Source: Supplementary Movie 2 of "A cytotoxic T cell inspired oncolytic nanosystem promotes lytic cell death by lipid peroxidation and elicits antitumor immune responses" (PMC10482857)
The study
The authors build "TIOs", porous particles about 10 µm across, made from macrophages loaded with light-responsive nanoparticles and then frozen in liquid nitrogen, so they are no longer living. The particles are designed to attach to tumour cells and, under 980 nm near-infrared (NIR) light, to produce reactive oxygen species and release RSL3, a GPX4 inhibitor. The authors test what this does to tumour cells in culture and in mice.

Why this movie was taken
It is the no-NIR condition for cultured 4T1 mouse tumour cells with TIOs bound to them, kept in the dark; a companion movie shows the same pairing with NIR. Similar pairs were filmed for CT26 and EMT6 cells. Single greyscale panel with black borders, apparently transmitted light, with no fluorescent marker visible. A scale bar is at lower right, but its label is not readable here. Frame interval and total duration are not stated. The paper does not say which objects in the frame are TIOs and which are 4T1 cells.

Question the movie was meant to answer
Does the shape or state of TIO-bound 4T1 cells change over time when no NIR light is given, and if so, how?

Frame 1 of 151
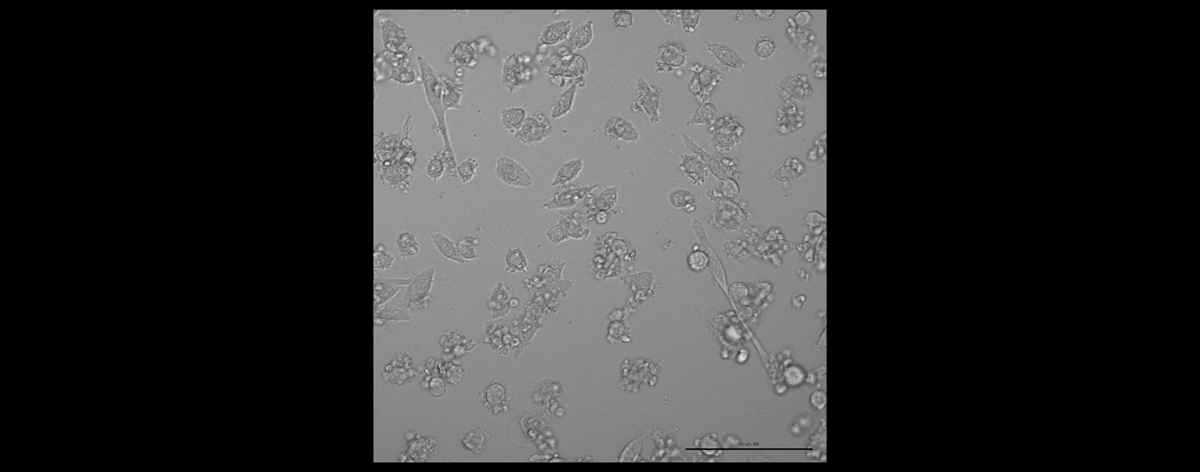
The system is 4T1 mouse mammary carcinoma cells sharing a dish with TIOs, the frozen, non-living macrophage particles. Living 4T1 cells hold their shape through actin, microtubules and adhesions to the substrate, and they protect their membranes with GPX4, which uses glutathione to reduce lipid peroxides. RSL3 blocks GPX4, and in other cancer cells the unchecked peroxidation ends in ferroptosis, with membrane rupture and swelling. NIR should supply both the reactive oxygen and the RSL3 release, so this dark condition asks whether bound particles alone, or drug leaking from them, alter the cells.

The culture starts out mixed. Many cells are attached and spread as spindles or ovals, and a few stretch into very long, thin processes, as cells with a working cytoskeleton and firm adhesion do. Others are compact and rough-edged, crowded with small round bodies, which could be bound particles, blebs or vesicles from stressed cells, or debris. The smooth, bright spheres could be TIOs, or tumour cells rounded for mitosis or detachment; without a label, I can't separate these. Some cells may therefore already be stressed, so what matters is whether spread cells keep their shape and motility. One frame shows neither movement nor viability directly.

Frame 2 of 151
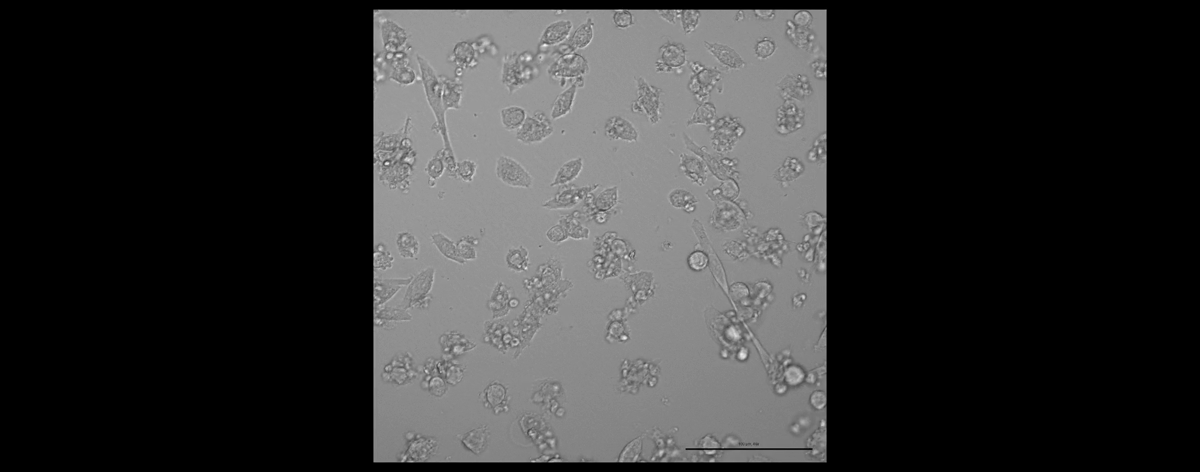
Some of the compact cells are remodelling their surfaces, while the spread 4T1 cells hold their overall form. One cell in a touching pair loses most of the knobs along its edge and becomes smooth, and a compact cell at the foot of the long spindle now carries a small round body on its far side that was not evident before. Changes this quick and local fit blebbing: actomyosin tension pushes membrane off the cortex, then new actin assembles beneath it and pulls it back. If so, some knobs belong to the cells themselves rather than being bound TIOs, and these cells still have a working, ATP-fed cortex. Loosely held particles or debris shifting, or a small focus change, could look similar.

The spindles and their long processes stay anchored, so their adhesions are holding. No cell visibly balloons or ruptures. One interval can't separate ordinary blebbing from early stress.

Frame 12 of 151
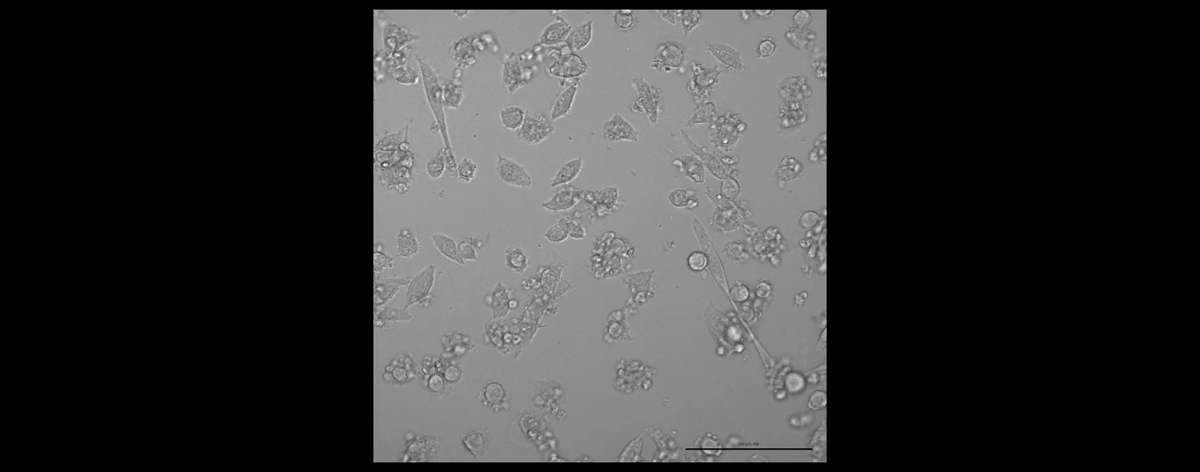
Attached 4T1 cells are actively crawling and reshaping in the dark, so their actin and adhesions still work with particles nearby. An oval cell near the middle of the culture spreads into an angular shape with pulled-out corners, and one near the upper left edge pushes a pointed protrusion into open space. Both fit actin polymerization at the edge followed by new adhesions. A spindle in the central group instead draws in its long end beside its neighbour, probably by myosin contraction as adhesions release. The very long spindle barely changes, so its grip remains stable.

The crowded, knobby cells behave differently. In a lower-left cluster two smooth, round bodies become distinct, and beside the long spindle another round body gains a clear outline. These could be rounding cells, swelling blebs or TIOs coming into focus. Swelling would be worrying, but I see no clear rupture, and no general loss of spread cells.

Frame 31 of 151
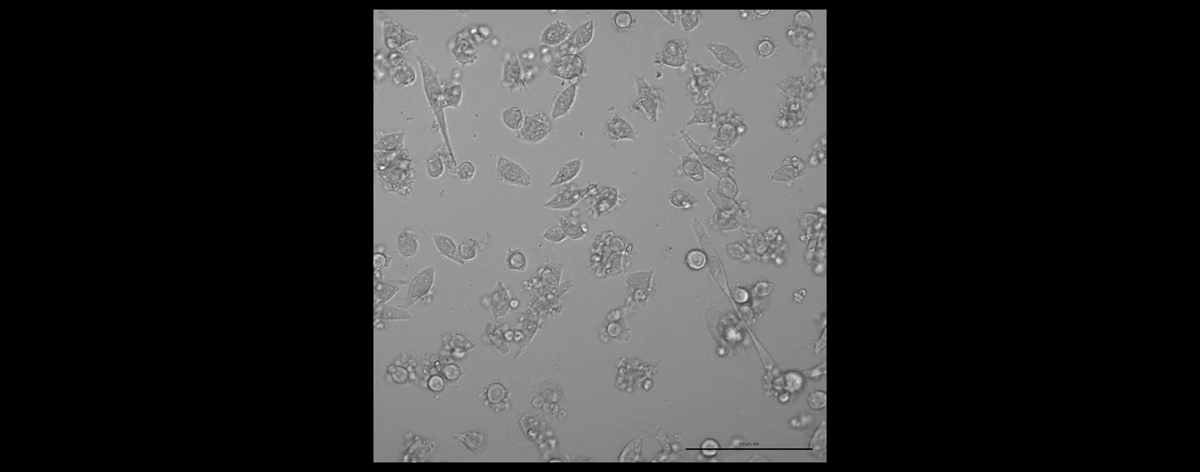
Many knobby 4T1 cells smooth their surfaces, and they take two routes. Some stretch out: near the right edge a knobby cell draws into an oval with round bodies gathered on one side, another left of the chain at upper right becomes a pointed oval with a bright body at one end, and a cell near the bottom extends a pointed protrusion, probably by actin assembly. Others lose their knobs and stay unspread. The right-hand cell at the upper-left spindle's foot is still studded at first, then becomes a smooth ball, as do a knobby cell left of centre, one of the lower-left pair and a round cell at the bottom edge.

Blebbing that subsides as the cortex re-anchors to the membrane would explain both, though shed particles could contribute. These spheres began as knobby bodies, so they are probably rounded tumour cells rather than inert TIOs. None visibly enlarges as it smooths, which argues against ballooning, but rounding also means weak adhesion. Several crowded clusters remain knobby, so smoothing is not uniform.

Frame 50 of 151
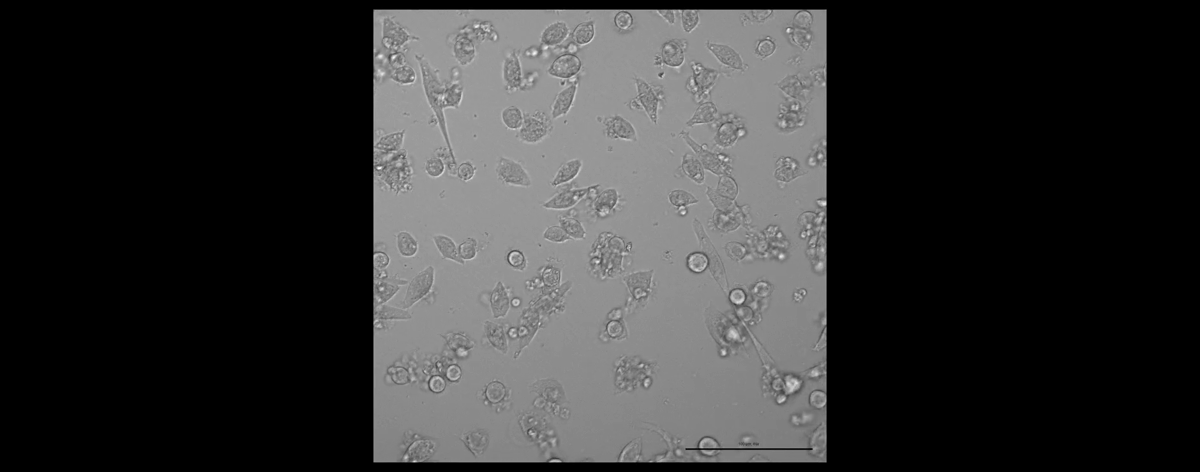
The attached 4T1 cells keep remodelling their surfaces in the dark, and the change runs both ways. In the upper group, a rough cell becomes a smooth oval while its pointed neighbour shortens and rounds; near the left edge, a knobby round cell also smooths and lengthens. This fits blebs being drawn back as actin reattaches membrane to the cortex. The oval near the right edge reverses: it becomes compact and knobby again, keeping a pointed tail, so its earlier elongation was not lasting recovery.

On an oval right of centre, a bright body moves from within the outline to just outside the lower edge. Cortical flow could carry a bound TIO there, or it could be a bleb. At the long spindle's lower foot, a smooth round body quickly becomes bright and irregular, perhaps a rounded cell blebbing or collapsing; a focus change could contribute.

The spindle stays anchored, and I see no widespread ballooning or rupture. Individual cells may be stressed, but the culture shows no synchronous death.

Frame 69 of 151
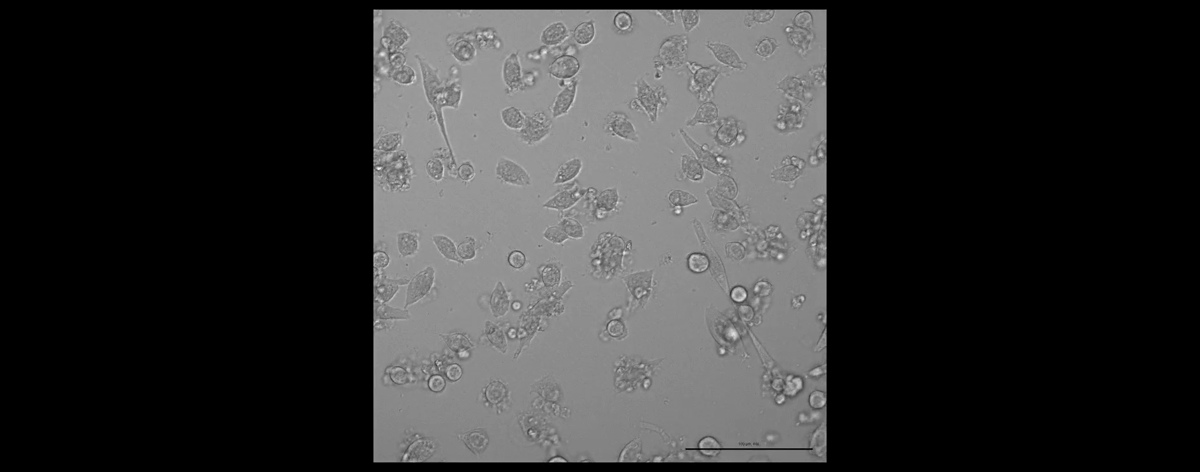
One 4T1 cell in the upper right leaves the common pattern and probably begins to fail. Its sharp rim fades after about frame 56, its interior turns granular and pale, and it broadens from about 18 to 23 µm while its internal motion drops. Cells that flatten can also lose a bright rim, but loss of contrast together with widening and slowing fits swelling as the membrane gives way better than active spreading.

Its neighbours keep their surfaces in flux. The knobby cell near the right edge flattens into an oval again, one swing of repeated rounding and respreading that needs working actomyosin and re-formed adhesions. In the central group a spindle draws in its long tip, an oval farther left grows corners, and a fine process below the broad cell beside the long spindle shows a branched end, either a filopodium or a retraction fibre.

The bright body at the spindle's foot resolves into several lobes, probably blebs. The large bright sphere beside that spindle keeps its outline, but its interior keeps churning, so it is more likely a rounded cell than an inert TIO. Any injury is cell by cell.

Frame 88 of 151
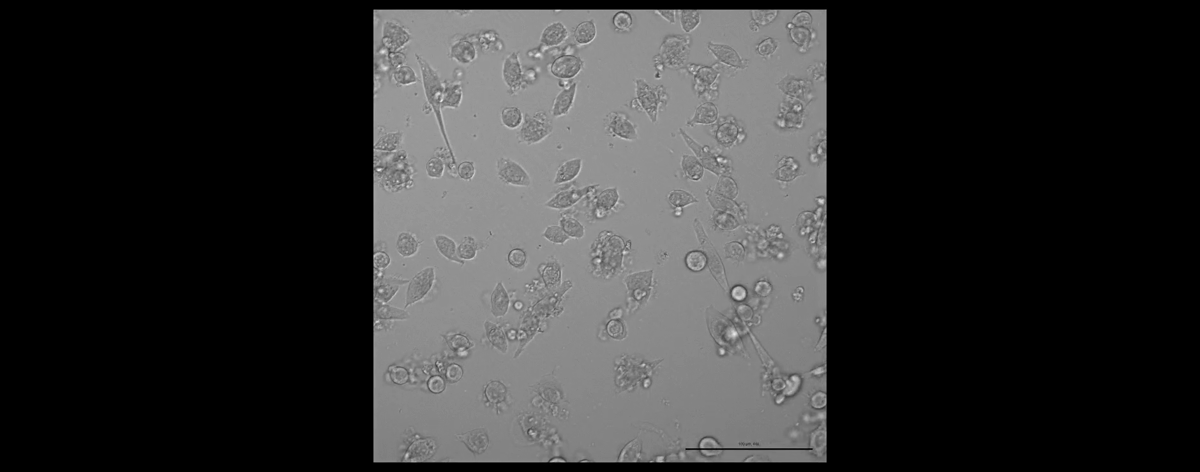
The 4T1 cells keep switching between spread and contracted states, and this interval leans toward contraction. The oval near the right edge pulls in again to a compact, knobby form with a thin tail, an elongated cell in the upper left group rounds and separates from its rough neighbour, and an angular cell near the left edge loses its corners. Cortical myosin probably outpulls weakened adhesions here. The central spindle does the reverse, extending its tip along its neighbour.

The pale upper-right cell goes the other way from all of these: it stays broad, about 25 µm across, loses the rest of its sharp rim, and its interior motion keeps falling, as in a cell losing ion and energy balance. The fine process below the broad cell stays in place while its small branched tip keeps changing, so its end is still being remodelled. At the lower spindle's foot, the lobed body becomes a smoother crescent; fusing or shifting blebs fit better than continuing fragmentation.

Near the bottom, a granular cell beside a faint, smooth, curved outline neither moves nor changes, so it was probably dead from the start, with the outline as an old membrane balloon or thin remnant. Most spread cells persist, so damage remains local.

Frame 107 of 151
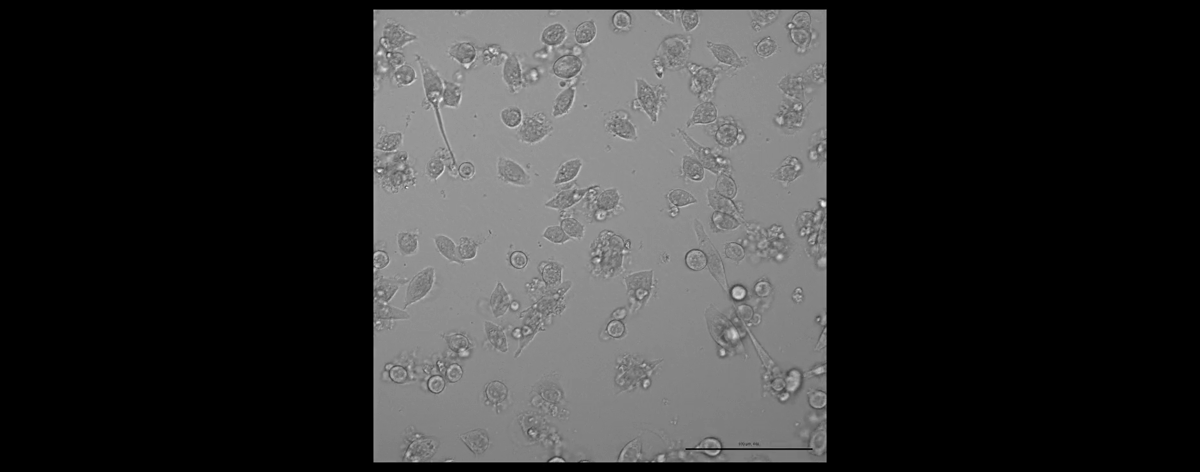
The long 4T1 spindle at the upper left gathers its body toward its upper end, leaving the lower part as a thin, even cable still attached at its foot. Slow retraction of a rear that keeps its last adhesion would do this, with myosin drawing cytoplasm forward. A small granular body on its side now sits at the base of the cell body instead of along the process, carried with the retreating surface; it could be a bound TIO or debris.

Other cells swing back toward spreading. The oval near the right edge broadens again late on, the left-hand round cell at the spindle's foot draws out to a point, and a cell near the upper left corner extends a pointed protrusion, probably through actin assembly and new adhesions, while an upper-centre cell rounds up.

The pale upper-right disc gains a smooth outer margin around a round central body, probably the nucleus, and by about frame 100 its interior stops moving altogether. A living lamella would keep shifting, as its flat neighbours do, so this cell has probably died. At the lower spindle's foot, the crescent thickens into a bean shape, possibly by further bleb fusion, though rotation could contribute.

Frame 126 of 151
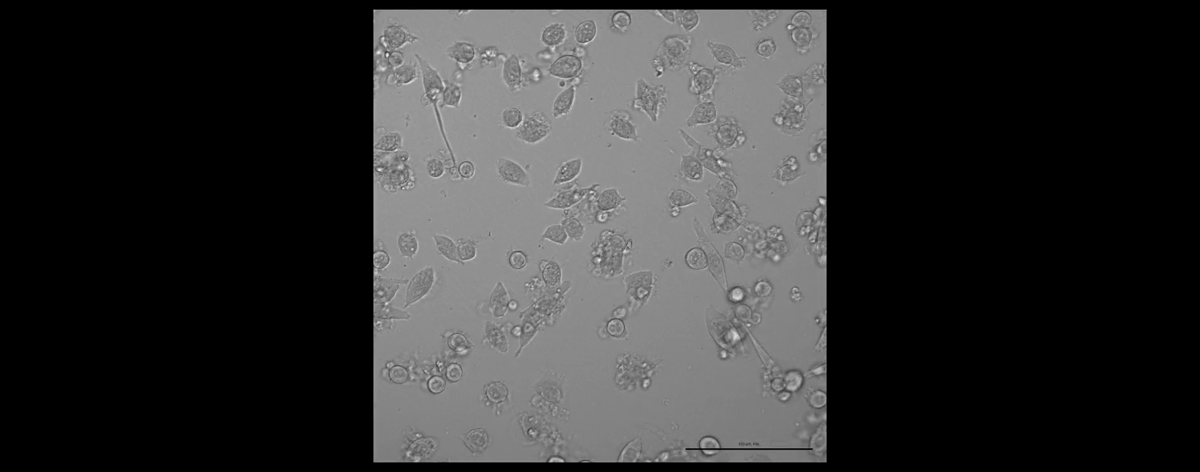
The 4T1 cells keep trading spreading for contraction, each on its own schedule. The pointed cell at the upper-left spindle's foot holds its shape for most of the interval, then quickly rounds, so its elongation was temporary. Near the top of that spindle, a round cell does the opposite late on, flattening into a wider, rough-edged form as actin probably pushes the margin onto the substrate. A smooth oval in the upper group also grows a pointed end.

The central-right stack changes most: its lowest cells lose their smooth outlines and become lumpy, and a thin tapering process disappears. Adhesion release followed by contraction and blebbing would explain this, although early injury remains possible.

At the lower spindle's foot, the bean-shaped body fills out into an oval and then a smooth, rounder body, which argues against continuing fragmentation but doesn't establish viability. The pale upper-right disc stays motionless, in contrast to the moving cells around it, so its failure looks permanent. Most spread cells remain attached.

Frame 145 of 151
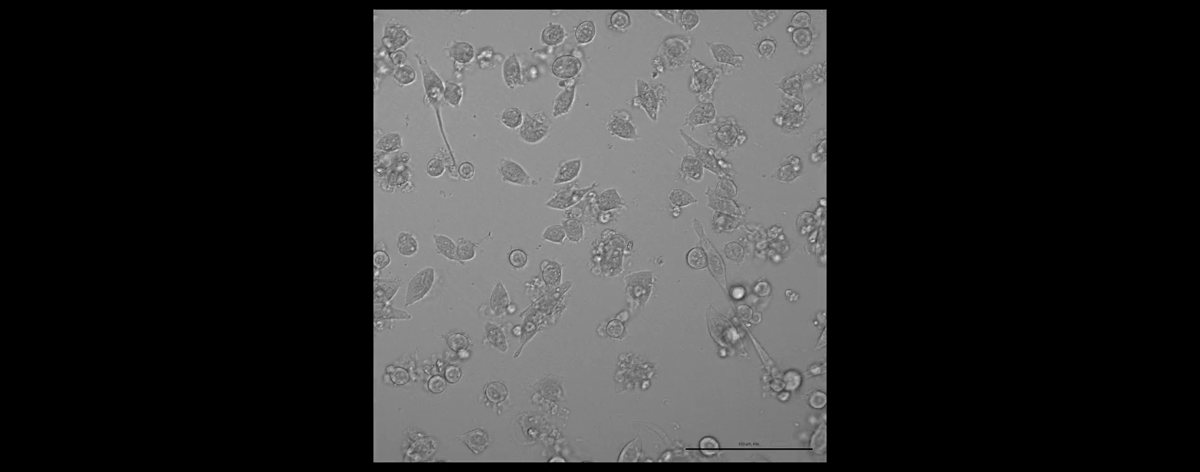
The 4T1 cells keep cycling between spreading and contraction, and one possible injury now looks reversible. In the central-right stack, the middle of the lumpy lower cells flattens by mid-interval into an angular form with a ragged margin, and keeps it. Actin-driven spreading onto new adhesions fits better than membrane failure, so I now favour contraction and blebbing over early injury for that cell.

Others contract. The cell near the top of the upper-left spindle gradually rounds again, reversing its recent spreading, and the upper group's oval loses its pointed end. The oval near the right edge shortens its tail and becomes compact, continuing its cycle. In the touching pair nearer the centre, one cell pushes out a thin loop of membrane around frame 143 and takes it back within about two frames, either a brief ruffle or a bleb. The left-hand pair keeps the fine beaded thread it has long trailed from its rounder cell, probably a retraction fibre.

The upper-right disc and the granular cell by the faint outline near the bottom stay motionless and do not enlarge, as dead cells would. The rest of the dark culture remains dynamic.

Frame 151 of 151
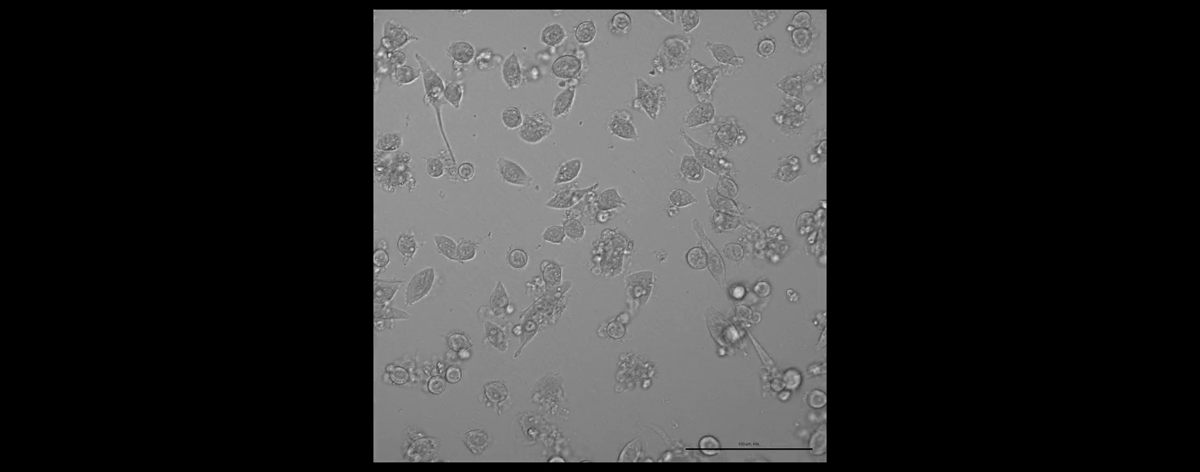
The 4T1 cells end the dark recording still remodelling. The rounded cell near the top of the upper-left spindle respreads, drawing out a point toward it, and the cell in that corner extends another pointed protrusion, probably through actin assembly and new adhesions. A rounded cell near the left edge also puts out short spikes. Others contract. The central-right spindle loses its thin lower tail late on, as when a rear adhesion lets go and myosin reels in the process, though breakage or thinning below visibility could look similar. An angular cell near the lower left edge draws in its point. The beaded thread on the left-hand touching pair stays, so it is a stable tether rather than a brief protrusion.

The upper-right disc and the granular cell by the faint outline near the bottom remain still. Without NIR, then, most cells change shape reversibly, one has probably died during the recording, and there is no culture-wide ballooning or collapse. That fits RSL3 staying largely contained or below a damaging dose, but this movie measures neither drug release nor lipid peroxidation, and a single death could equally come from handling.

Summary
The 4T1 cells hold their shape through a balance of actin-driven spreading, substrate adhesion and myosin contraction; GPX4 should protect their membranes from lipid peroxidation. TIOs carry the GPX4 inhibitor RSL3, but without NIR its release should stay low. Frame interval is unknown, so times are frame numbers; sizes assume a 100 µm scale bar, as its enlarged label appears to read. Many cells start crowded with knobs (frame 1). By frames 31 to 50 several have smoothed, probably as blebs retract or bound bodies shed: some spread into spindles and ovals, others become smooth, unspread spheres and mostly stay so. Individual cells then spread and contract unsynchronized to frame 151; the oval near the right edge does so repeatedly. The upper-left spindle stays attached, but from about frame 31 to 107 its body gathers upward and its lower part thins to a cable. One upper-right cell probably dies: it pales and widens from about 18 to 26 µm between frames 56 and 107, and its interior is motionless from about frame 100. A granular cell near the bottom is motionless from the start. I saw no culture-wide ballooning and no unmistakable division.

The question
Yes, the attached cells change shape, but mostly by spreading, rounding, smoothing and moving processes, often reversibly. Most stay active: motionless area rises only from about 1 to 3% of the cell-covered area, against about 3 to 35% in the companion 4T1 movie with NIR, where cells round, swell and turn pale. Surface motion does subside overall by about a third, in both 4T1 movies. So the dark culture shows little gross damage, broadly as the authors describe, with one probable death as an exception. The movie answers partly: TIOs can't be identified reliably, it reports no viability dye, RSL3 leakage or lipid peroxidation, and it has no TIO-free comparison. Small smooth refractile bodies about 8 to 10 µm across, such as the pair in the chain left of centre, are the likeliest TIOs by size. The larger spheres that began as knobby bodies are probably rounded cells.

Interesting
1. Many knobby cells smooth by frames 31 to 50, yet only some spread. They could be recovering from plating or handling, or losing or internalizing particles, while the round ones adhere poorly or prepare to divide. The two outcomes are fairly certain, their cause is not. Label membrane and TIOs separately, and film TIO-free cells.

2. The upper-left spindle gathers its body at one end while a small granular body on its side travels about 15 µm toward the cell body (frames 31 to 126). Slow rear retraction under myosin tension could explain both; if the body is a TIO, the tumour cell is moving its bound particle. I am fairly sure of the movement, less of the mechanism. Image paxillin, F-actin and labelled TIOs, with and without a myosin inhibitor.

3. The upper-right cell's paling, widening and loss of motion resemble necrotic swelling. Swelling is a late step of ferroptosis and of other necrotic deaths in fibroblasts (PMC10657445), so shape can't say whether leaked RSL3 killed it or handling did. I am fairly confident it died, not why. A membrane-impermeant dye, a lipid-peroxidation probe and ferrostatin-1, which suppresses lipid peroxidation rather than blocking RSL3 itself, would tell these apart.

